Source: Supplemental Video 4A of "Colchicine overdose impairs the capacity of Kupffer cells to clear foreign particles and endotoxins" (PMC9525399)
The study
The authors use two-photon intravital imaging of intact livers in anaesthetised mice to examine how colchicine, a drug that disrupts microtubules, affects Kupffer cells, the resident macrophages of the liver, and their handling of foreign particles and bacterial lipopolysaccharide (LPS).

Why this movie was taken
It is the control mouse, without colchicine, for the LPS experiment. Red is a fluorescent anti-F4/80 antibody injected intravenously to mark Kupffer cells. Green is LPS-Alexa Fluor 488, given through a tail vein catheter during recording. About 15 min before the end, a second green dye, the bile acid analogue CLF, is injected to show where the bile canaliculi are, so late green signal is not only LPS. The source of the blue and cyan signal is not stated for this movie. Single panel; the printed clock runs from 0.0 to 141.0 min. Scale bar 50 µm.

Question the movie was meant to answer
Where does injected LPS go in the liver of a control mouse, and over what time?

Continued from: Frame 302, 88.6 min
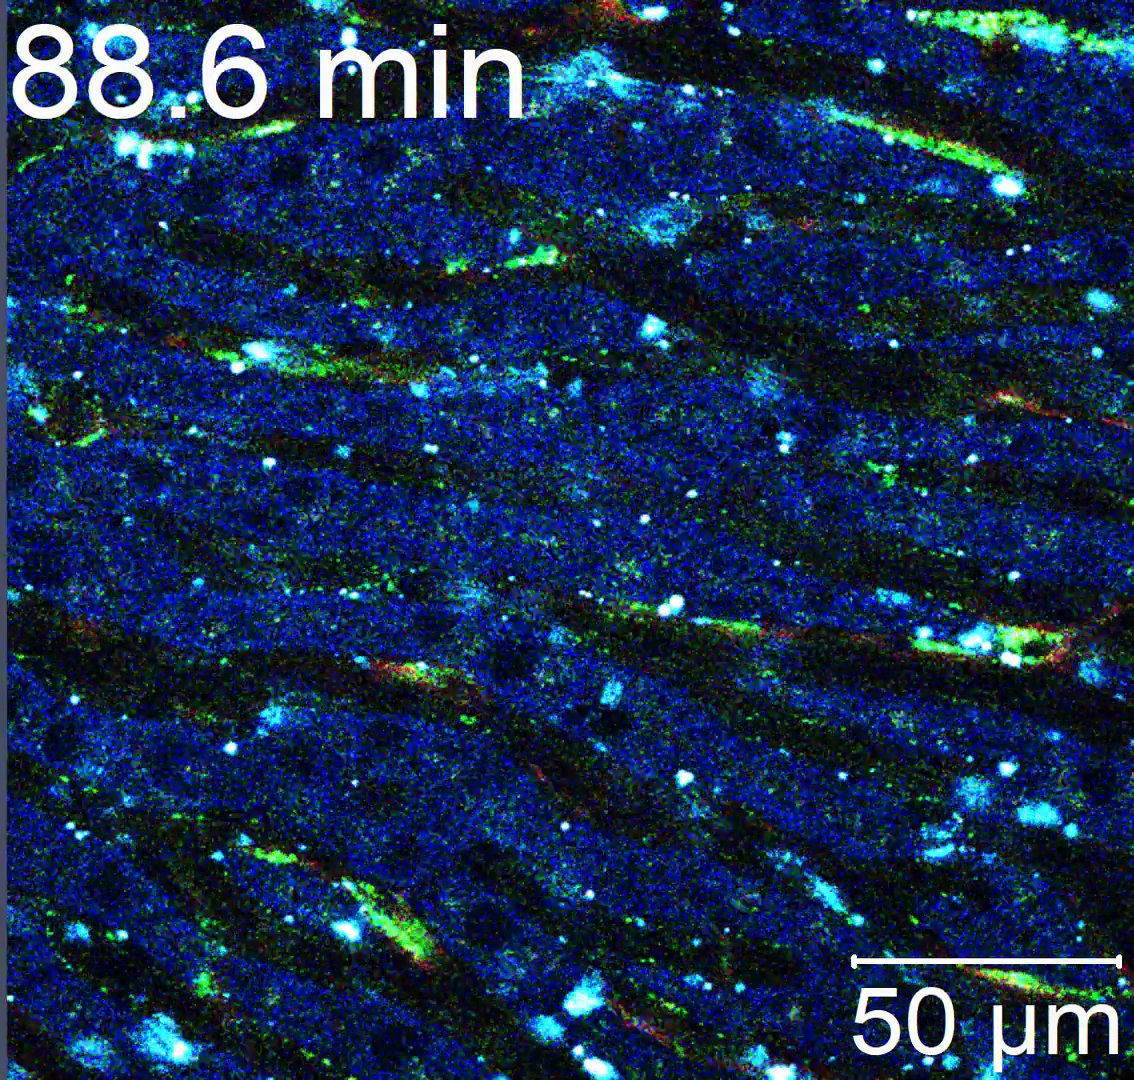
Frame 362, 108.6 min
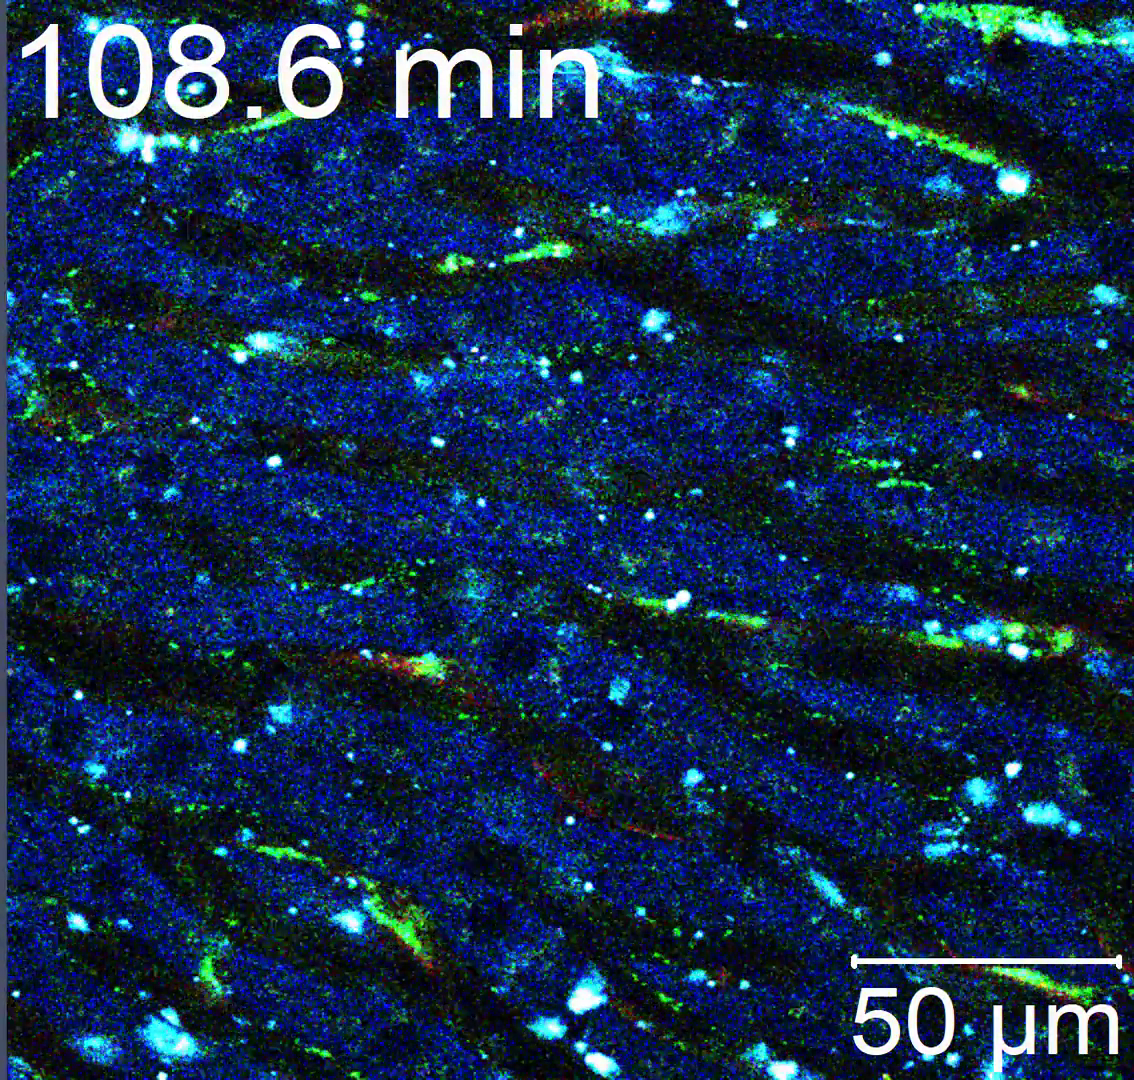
Kupffer cells are still the main LPS store at 108.6 min, and the plateau holds. Wall-lining cells stay LPS-bright over lumens with only faint speckle, as expected if cargo is being retained, though label persistence says nothing about whether the LPS is intact or degraded.

F4/80-poor beads along the sinusoid walls reach roughly 85-90 in the field by about 102 min and then stop increasing, so this slower store also seems to approach a plateau. The right-hand cluster resolves into two short dashes along its sinusoid, which fits endothelial vesicles or thin Kupffer processes.

The open centre of the Kupffer cell near the right edge stays visible to about 102 min, then narrows, leaving a broken LPS-bright rim with less F4/80. A stable vacuole is therefore less likely, but folding processes and a focal shift both remain possible. The upper-left spindle keeps its strand until about 106.6 min and loses most of it by 108.6 min, too abruptly to count as LPS degradation.

Hepatocytes contain granule clusters with signal in several channels that were already there before LPS, probably autofluorescent lysosomes. Their LPS-channel brightness has not risen, though it has held up slightly better than their F4/80-channel signal, so slow uptake of a little LPS is possible. No canalicular network is distinguishable.

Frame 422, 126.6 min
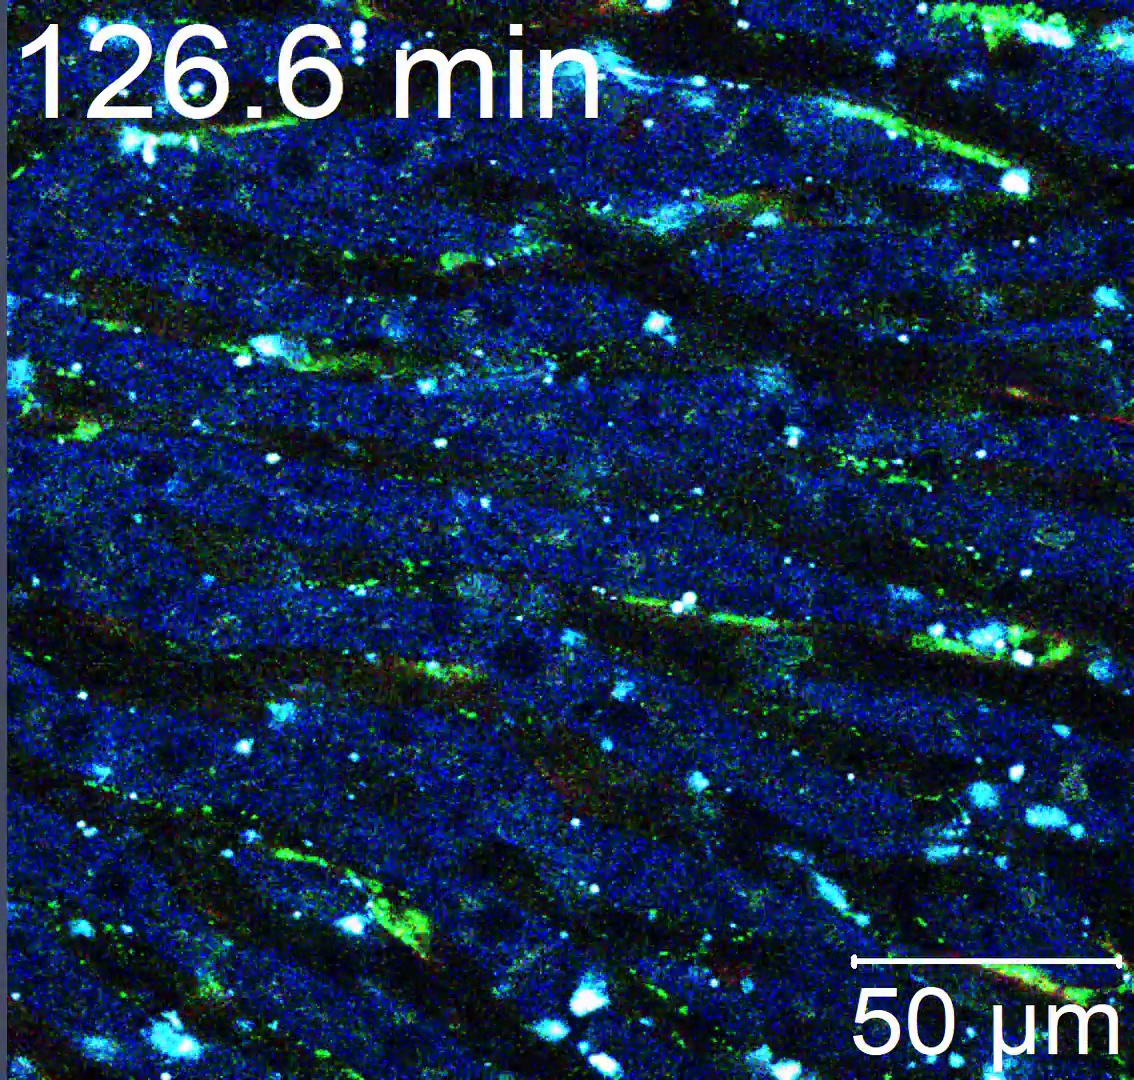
Kupffer cells still hold most of the visible LPS at 126.6 min, about two hours after it arrived, and the wall-lining cells show no consistent gain or loss. The two-part LPS-positive profile in the upper middle dims at 115.3 min, recovers by 118.6 min and fades again at 126.6 min. The upper-left spindle also regains part of its strand with both labels. Such reversible losses support changing optical sections rather than LPS release or degradation. By the left edge, scattered puncta give way to a compact LPS-bright spot by about 122 min, either part of a Kupffer cell drawing together or a new slice through it.

F4/80 has faded across the field while LPS has not: on labelled Kupffer cells it is roughly 40% weaker than at 30 min, and one mid-left cell has lost most of it while keeping LPS. Antibody internalisation, loss of F4/80 from the surface or bleaching could do this. The F4/80-poor beads along the sinusoids stay numerous, with no clear further increase.

CLF is due about now, but neither lumens nor hepatocytes brighten and no canalicular network appears. This is probably the last view before CLF, with LPS transfer to bile still undetected.

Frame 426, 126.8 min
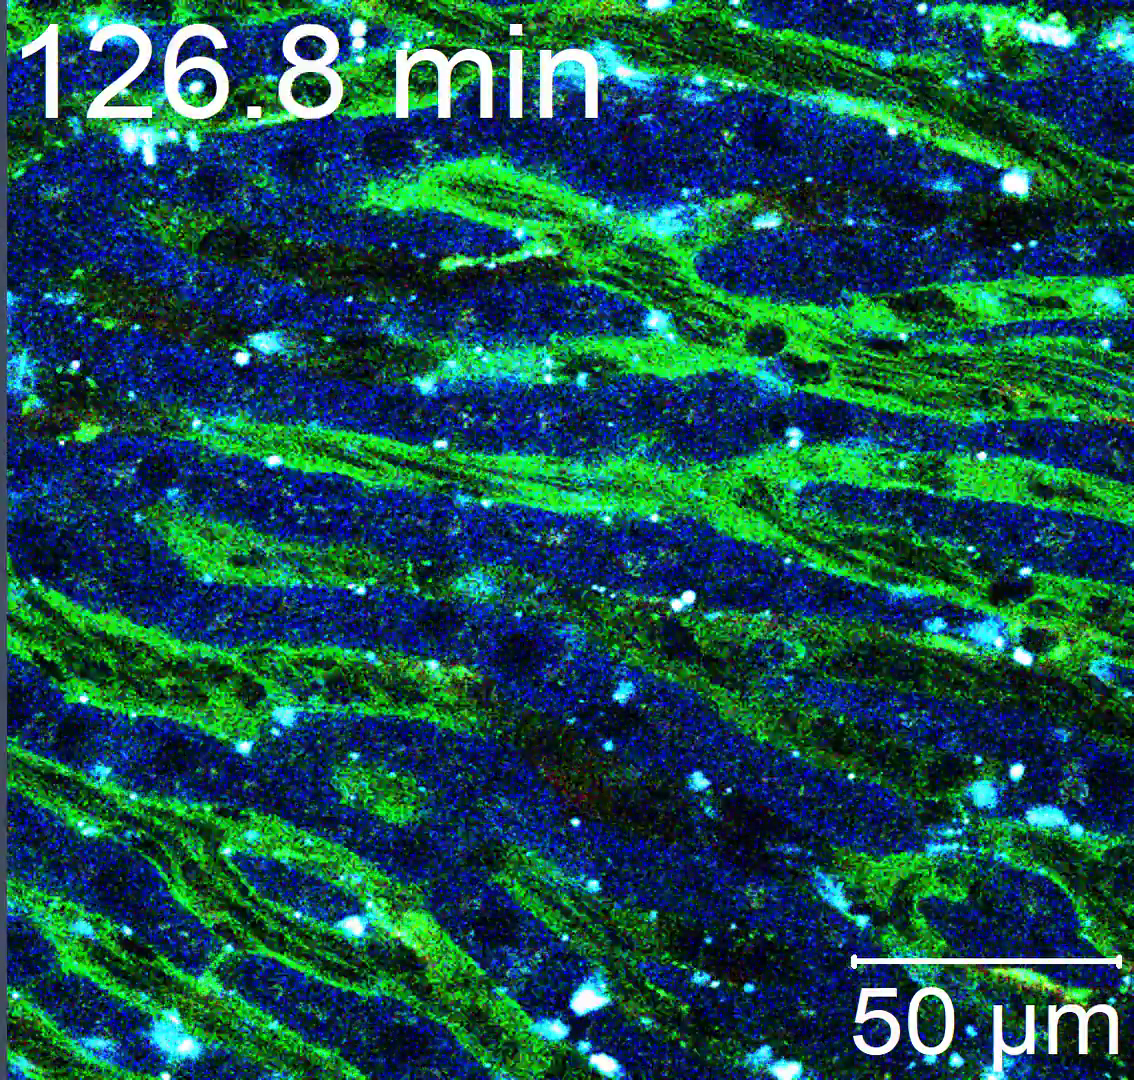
CLF has almost certainly just reached this part of the lobule in the plasma, confirming 126.6 min as essentially the last view before CLF. Sinusoids in the lower left and the upper right brighten at about the same time, and within a few seconds most of the network carries strong signal. This sharp front contrasts with the slow, faint arrival of LPS and shows that most of these vessels are perfused. Several segments, mainly in the upper left and lower right, are still dimmer, probably on slower or longer flow paths.

Dark streaks along the lumens are probably red cells excluding the dye as they flow, with brighter, cell-poor plasma near the walls and perhaps in the space of Disse. A dark round body about 8 µm wide at one sinusoid junction stays put as dye passes, so it may be an adherent leukocyte or part of a wall cell.

Hepatocytes show no clear gain and no canaliculi are outlined, so CLF is still mainly on the blood side. Kupffer cell LPS can no longer be judged where dye surrounds it.

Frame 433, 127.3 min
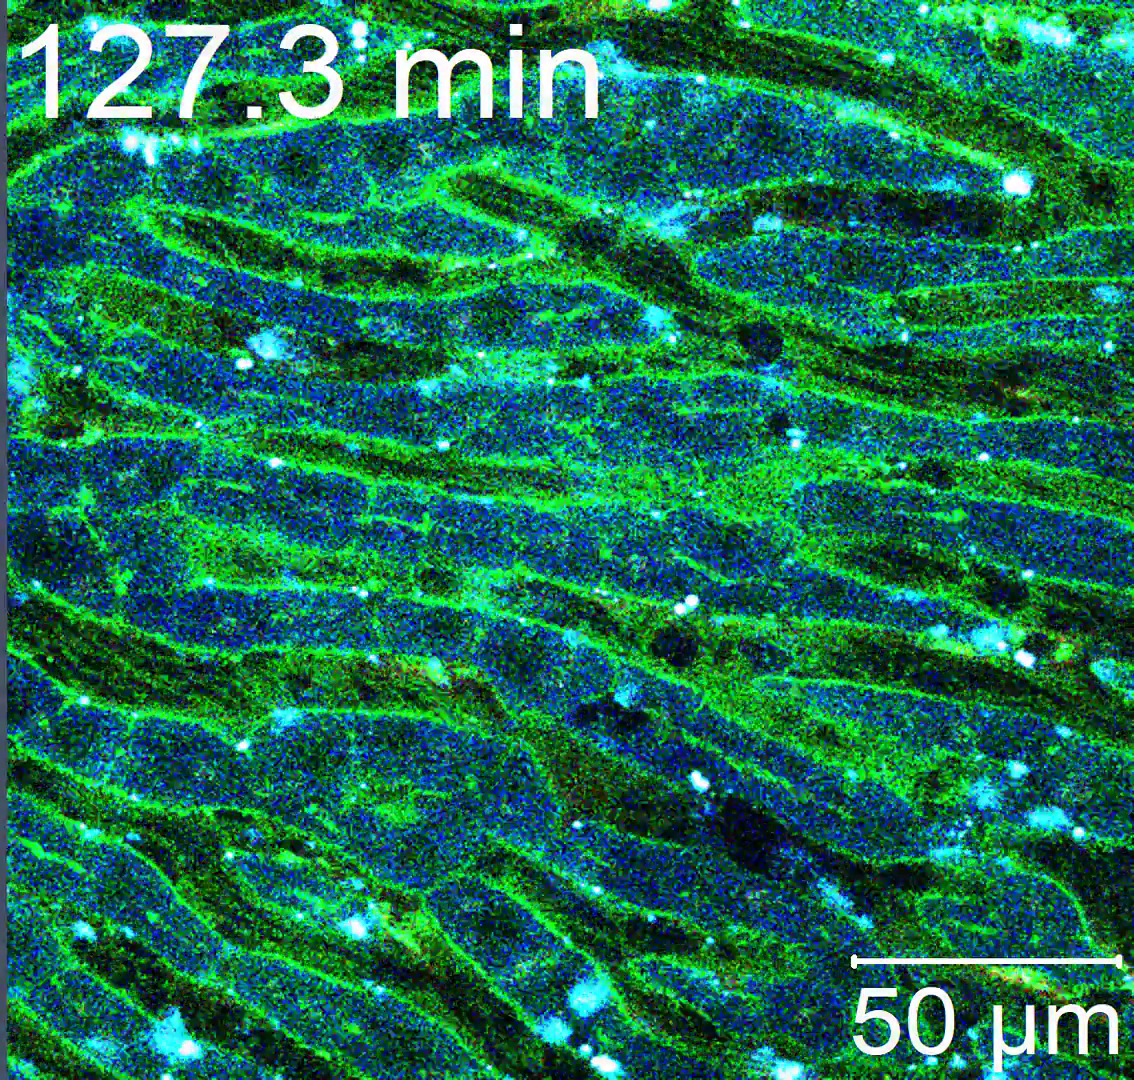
Hepatocytes are now drawing CLF out of the blood, probably through OATP-type carriers on their sinusoidal membranes. Over about 30 s the lumens dim, while thin bright rims remain along the sinusoid walls and hepatocyte cytoplasm gains signal, slightly by 126.9-127.0 min and clearly by 127.3 min. The rims probably mark dye in the space of Disse or at the hepatocyte membrane, strengthening that earlier suggestion. Most vessels that lagged also fill, so they were slow rather than unperfused; one dark patch below mid-field still gains little.

Short, sometimes branched lines appear within the hepatocyte plates by 127.3 min. They are probably the first canaliculi receiving CLF, known from other work to be exported largely by Mrp2. Some border-like arcs seen from 126.9 min join the sinusoid side and may instead be dye between neighbouring hepatocytes.

The dark round body at the sinusoid junction stays put, consistent with an adherent or wall cell. This new hepatocyte and canalicular signal follows CLF, so it is not evidence of LPS transfer.

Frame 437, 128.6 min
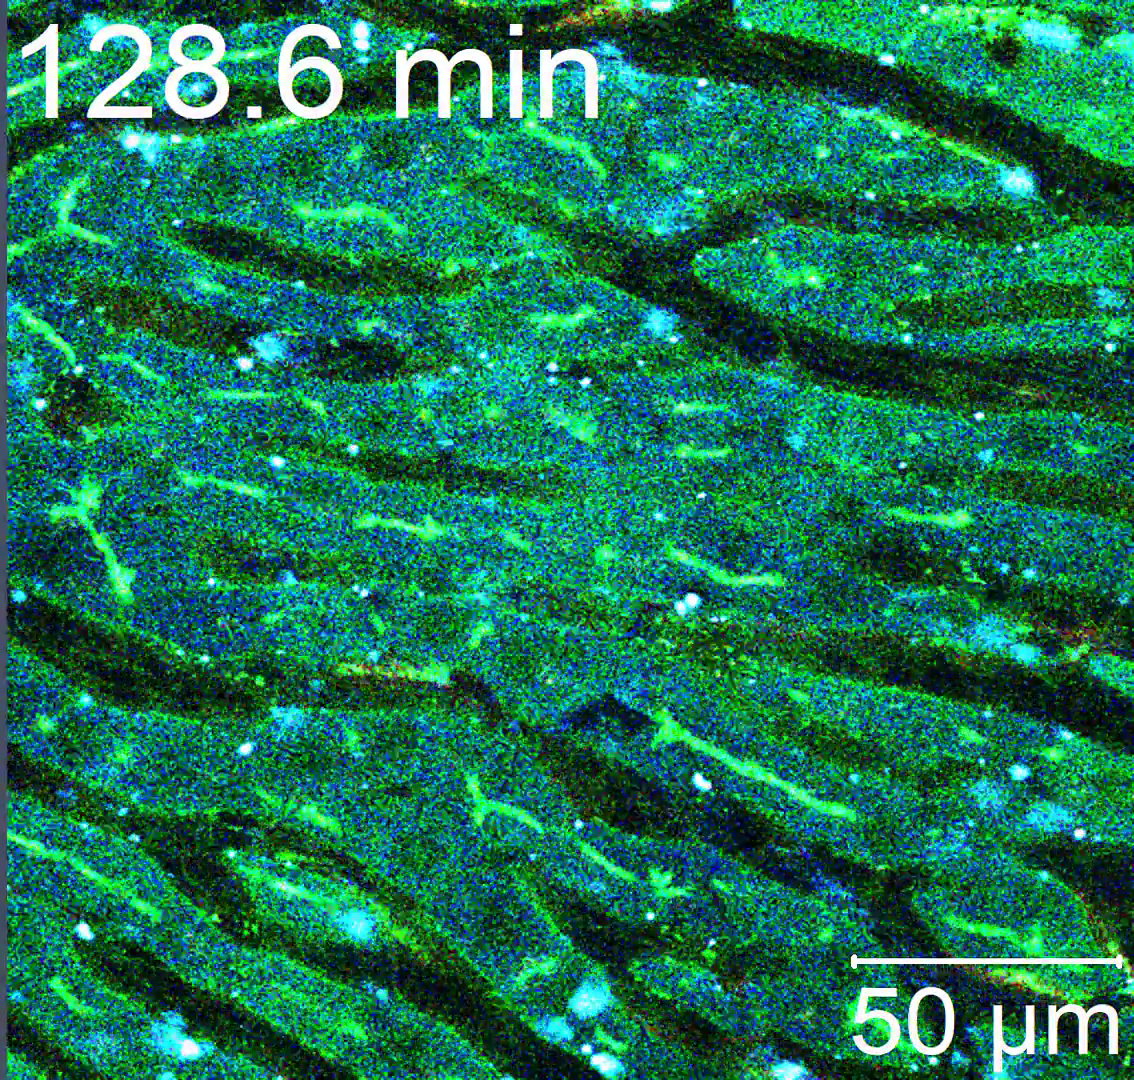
Hepatocytes have taken up much of the circulating CLF and are now secreting it into bile. Their cytoplasm brightens most quickly up to about 128.0 min and peaks near 128.3 min, a little over a minute and a half after the dye arrived, so from here export begins to match uptake. The lumens have lost about 40% of their dye signal by 128.6 min and the rims on the sinusoid walls largely fade; some CLF therefore remains on the blood side, although glow from the filled hepatocytes adds to what is seen in the lumens. Short and Y-shaped lines within the plates sharpen and outshine the cytoplasm, one running nearly 40 µm. They persist as the plasma signal fades, which confirms them as canaliculi; the sinusoid-side arcs mostly disappear, so those were probably dye near the blood-facing membrane.

As plasma clears, LPS-channel signal with F4/80 shows again on several wall-lining Kupffer cells, and F4/80-poor beads reappear along right-hand sinusoids, consistent with LPS retained there. The dark patch below mid-field now blends with the emptying lumens. The positions of these canaliculi showed no rise in LPS-channel signal from about 70 min until CLF, so they do not show LPS excretion.

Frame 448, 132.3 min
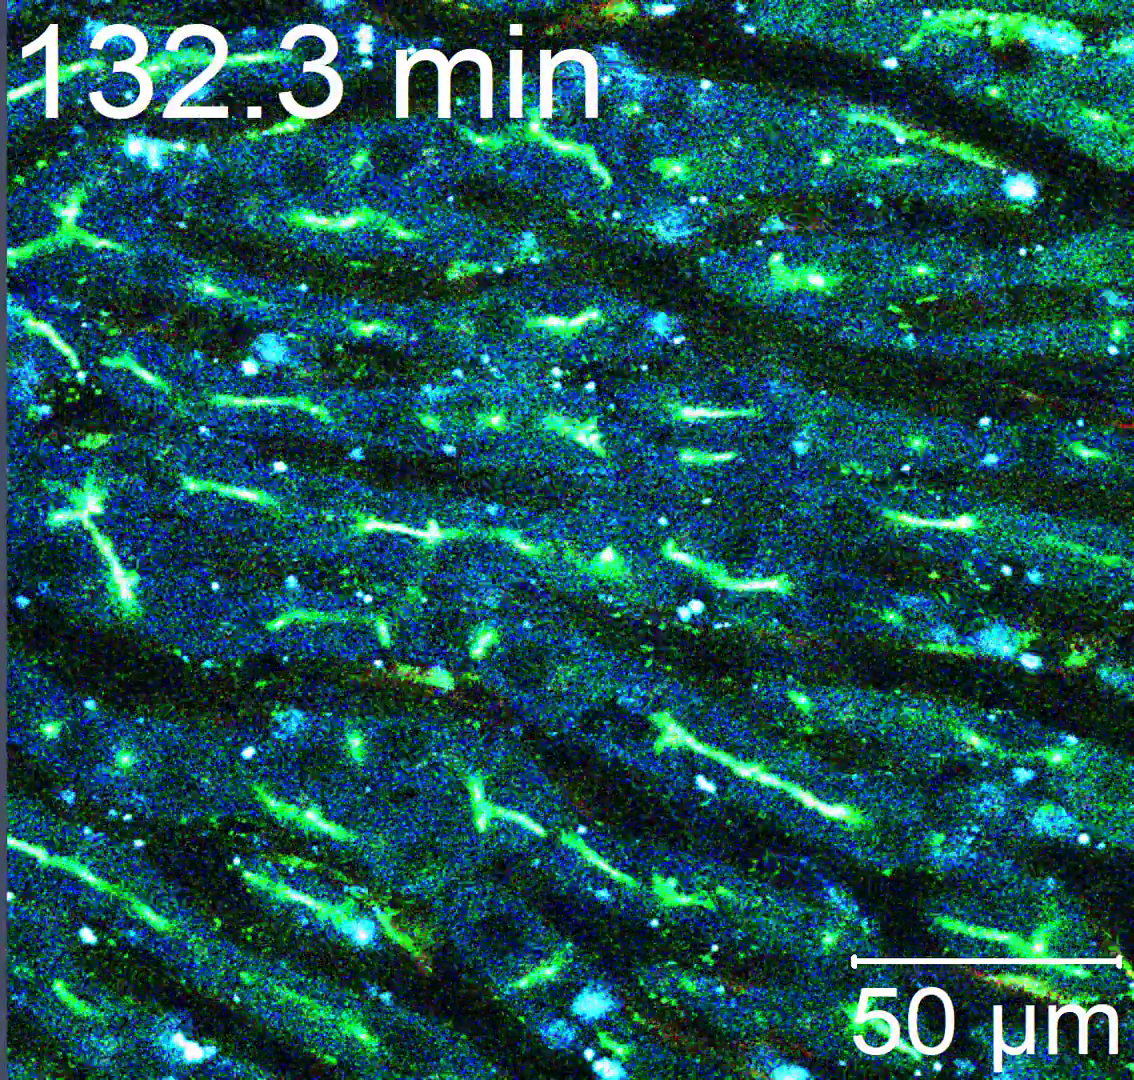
Hepatocytes are now emptying their CLF into bile, so export has overtaken uptake. Their cytoplasm dims steadily from 128.6 to 132.3 min, losing about half of its CLF signal, while the canaliculi brighten slightly until about 130 min and then hold near the top of the display range. Bleaching alone would not empty the cells and leave the canaliculi bright, and the sinusoids keep darkening, so return of dye to blood is not evident. ATP-driven export, probably mainly through Mrp2, can concentrate CLF in these narrow lumens well above the cytoplasmic level.

Emptying is uneven. Many hepatocytes toward the left and centre have lost half of their CLF by about 131-132.3 min, whereas those along the right side, most clearly in the upper right corner, are still above half at 132.3 min; later dye delivery or differences in transporter level could explain this. Faint lines become distinct canaliculi and some segments join, probably as bile fills more of the network. One extra length seen only at 131.6 min is a passing focal shift.

A few sinusoid-lining Kupffer cells still carry LPS-channel signal with F4/80, as before CLF. The canalicular signal again tracks CLF and does not show LPS excretion.

